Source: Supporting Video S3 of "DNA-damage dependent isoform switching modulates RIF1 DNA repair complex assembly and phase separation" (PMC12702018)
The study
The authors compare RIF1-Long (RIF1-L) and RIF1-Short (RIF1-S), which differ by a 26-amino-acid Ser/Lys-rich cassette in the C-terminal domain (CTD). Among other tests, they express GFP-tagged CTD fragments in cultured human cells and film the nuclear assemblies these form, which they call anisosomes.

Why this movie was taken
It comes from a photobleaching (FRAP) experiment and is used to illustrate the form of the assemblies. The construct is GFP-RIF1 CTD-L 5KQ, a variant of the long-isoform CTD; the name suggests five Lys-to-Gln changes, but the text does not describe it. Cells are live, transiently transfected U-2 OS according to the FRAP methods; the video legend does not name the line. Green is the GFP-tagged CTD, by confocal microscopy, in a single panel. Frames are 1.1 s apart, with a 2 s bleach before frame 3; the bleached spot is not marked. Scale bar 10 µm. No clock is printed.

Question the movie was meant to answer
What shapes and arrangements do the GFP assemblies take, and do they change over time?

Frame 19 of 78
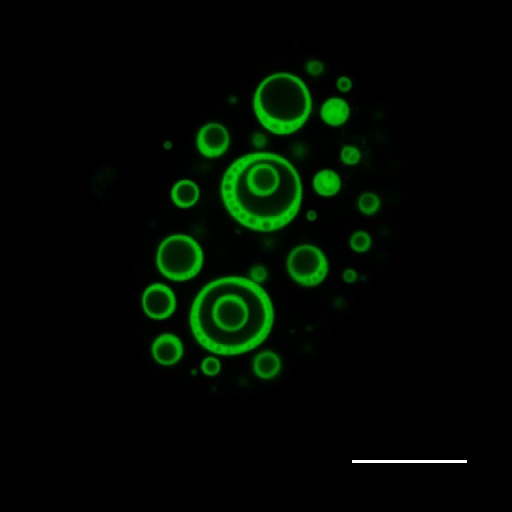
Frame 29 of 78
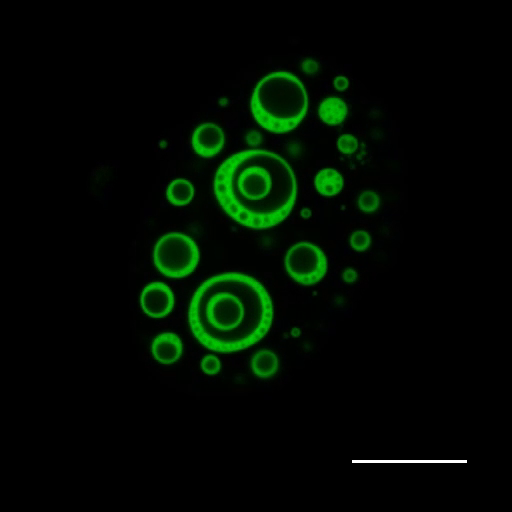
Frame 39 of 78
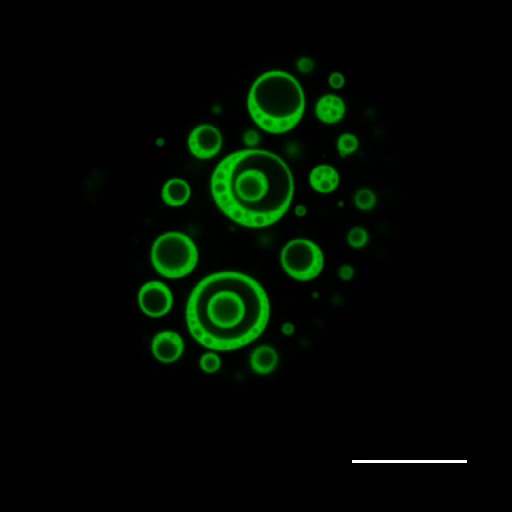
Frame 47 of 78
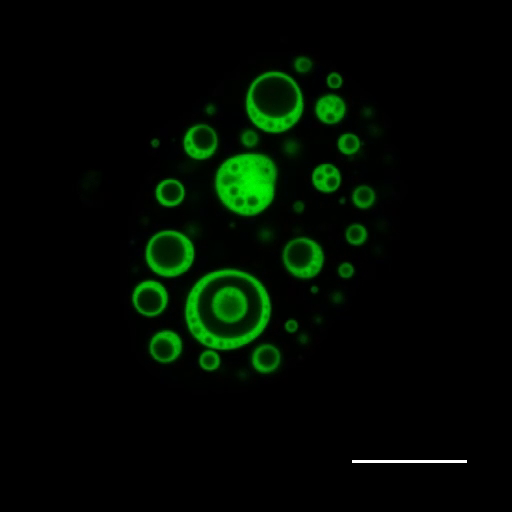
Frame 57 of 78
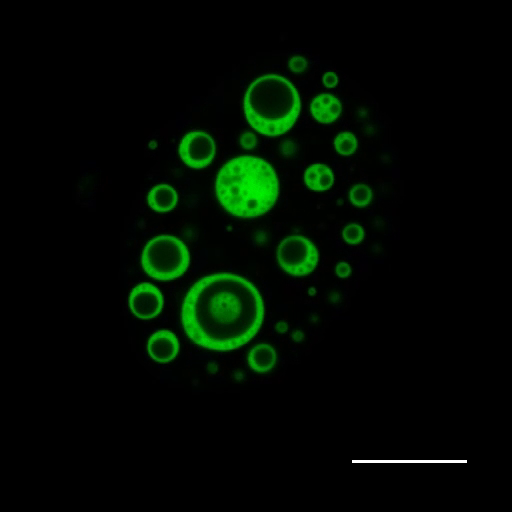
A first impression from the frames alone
A shell inside a lumen reorients in seconds while similar-sized shells outside hold their orientation. Seen: the inner shell, about 3 µm wide, moves its thick side around and in and out of focus within seconds (frames 36-40, 56-77). The central medium shell, only slightly larger, keeps its thick side toward the same lower-right direction from frame 1 to 78, and the upper-left medium shell keeps a lower-left thick side for most of the movie. Established: free rotational diffusion depends steeply on size, so shells of similar size make a fair comparison. Inference: the lumen may be a low-viscosity fluid without chromatin, while shells in the nucleoplasm are caged. The notes mention tumbling but not this contrast, which could make nested shells natural probes of lumen rheology.

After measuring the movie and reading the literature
Nested nuclear shells tumble faster than those outside
In one cell, both hollow protein shells trapped inside larger shells swivel and jiggle several times faster than eight shells of similar or other sizes just outside, roughly as heat alone would move them in a watery fluid, although what fills the cavity and what holds back the outside shells were not tested.

The movie shows one nucleus full of hollow green shells, two of which hold a smaller shell. The claim was that the inner shell of the lower nest turns within seconds while similar shells outside keep their orientation. The contrast is there, in 2 of 2 inner shells against 8 of 8 tracked outside shells. It comes from one cell, and no other movie shows nests in the frames sampled.

Each shell was tracked and its thick-side direction measured. The lower inner shell (3.1 µm) turns by a median 10.8° per 1.1 s frame and the upper (2.8 µm) by 13.1°; outside shells of 2.3-5.1 µm turn 1.3-5.7°. Some outside shells are smaller than the inner ones, so size does not explain it. Inner shells also step 0.20-0.26 µm per frame, against 0.03-0.05 µm outside. Outside shells are slow rather than fixed: one creeps about 100° over the movie.

Is it rotation? With one plane this is inferred. In frames 55-64 the outline shrinks and fills, so axial motion contributes. But the thick side reverses at full radius, and simulated shells bobbing without rotation turn under 1° per frame, whereas D=0.02 rad²/s gives 10.3°. Pocket patterns fit a rigid turn clearly better in 4 of 10 frame pairs; six are uninformative. Between fusions the rate stays as high.

The rate is near what heat would give in fluid 2-3 times as viscous as water at 37 °C or a little more. Rotation of the lower shell predicts a one-frame mean squared displacement of 0.037 µm², and 0.038 was measured; for the upper shell it predicts 0.027, and 0.069 was measured, so one of two agrees and stirring or tracking error may add to the other. Small outside shells behave as if in a medium about eight or more times thicker, but their rotation lies within the estimator's jitter floor. Shells over 5 µm do not show the size-corrected contrast, probably because they reshape and fuse.

Seen: the speed contrast. Inferred: a free-flowing lumen. Untested: that it lacks chromatin, or that chromatin cages the outside shells; there is no DNA channel or tracer.

The paper reports nesting and suggests fusion intermediates, but the passages read and Fig. 7 do not treat this motion. The nearest paper opened, a review, already describes nearly watery nucleoplasmic fluid and chromatin-trapped large bodies. What is left as new is the side-by-side case inside a condensate lumen. A z-stack time-lapse with DNA stain and an inert tracer would decide it.

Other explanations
1. Axial bobbing or focal drift alone (about 7%): contributes (radius drops in frames 55-64), but cannot reverse the thick side at full radius (left at 23-31, lower-left to bottom at 70-75); simulated jitter gives <1° per frame.
2. Reshaping: the cavity shifts in a liquid wall (about 10%). Outside shells have the same kind of wall without this speed; pocket coherence is against it, but in only 4 of 10 pairs.
3. Stirring by fusion or active flow (about 10%): fusions near frames 3-5, 12-14, 25 and 53-55, and the 54→55 jump coincides with one. Between these, frames 27-52 and 57-78, rates stay 0.017 and 0.030 rad²/s. The upper shell's excess translation would fit some stirring or tracking error.
4. Outside shells pinned by wetting or contact, not chromatin: not tested, compatible with a fluid lumen.
5. Whole-nucleus drift or rotation: translation subtracted; outside shells turn in different senses. Rejected.

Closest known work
PMC10416959 (opened at passages), review of nuclear material properties, is nearest: nucleoplasmic fluid has nanoscale viscosity 2-3 times water, while large bodies move slowly because chromatin traps them. Same: both halves of the contrast as general physics. New: a 3 µm body inside a condensate lumen moving at near-watery rates beside slow ones in the same nucleus.
PMC10275875 (opened at passages): dilute vacuoles in DNA droplets in vitro; growth and popping, no shell turning inside in those passages.
PMC11465050 (opened at passages): hollow poly-PR nuclear condensates; architecture only.
Abstract openings only: PMC12688062 (TDP-43 condensates with Hsp70-enriched core, so lumens need not be empty), PMC12254321 (chromatin and condensate dynamics), PMC13182209 (nested coacervate vesicles).

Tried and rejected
First tracking used seeds in cropped coordinates: discarded. Circle fit lost the central shell: retracked. First simulation crashed, rerun. The rigid-rotation fit is coarse (10° grid, one cap) and gained >0.1 in only 4 of 10 pairs: support only. D·R³ of shells >5 µm equals the inner values and is put down to wall growth and fusion, which is inference. S4/S5 outside shells turn 2-9° per roughly 5 s frame, but their dipoles (0.02-0.04) are too weak for a good test. An earlier statement of mine, '3-10 times faster', was corrected to 2-10.

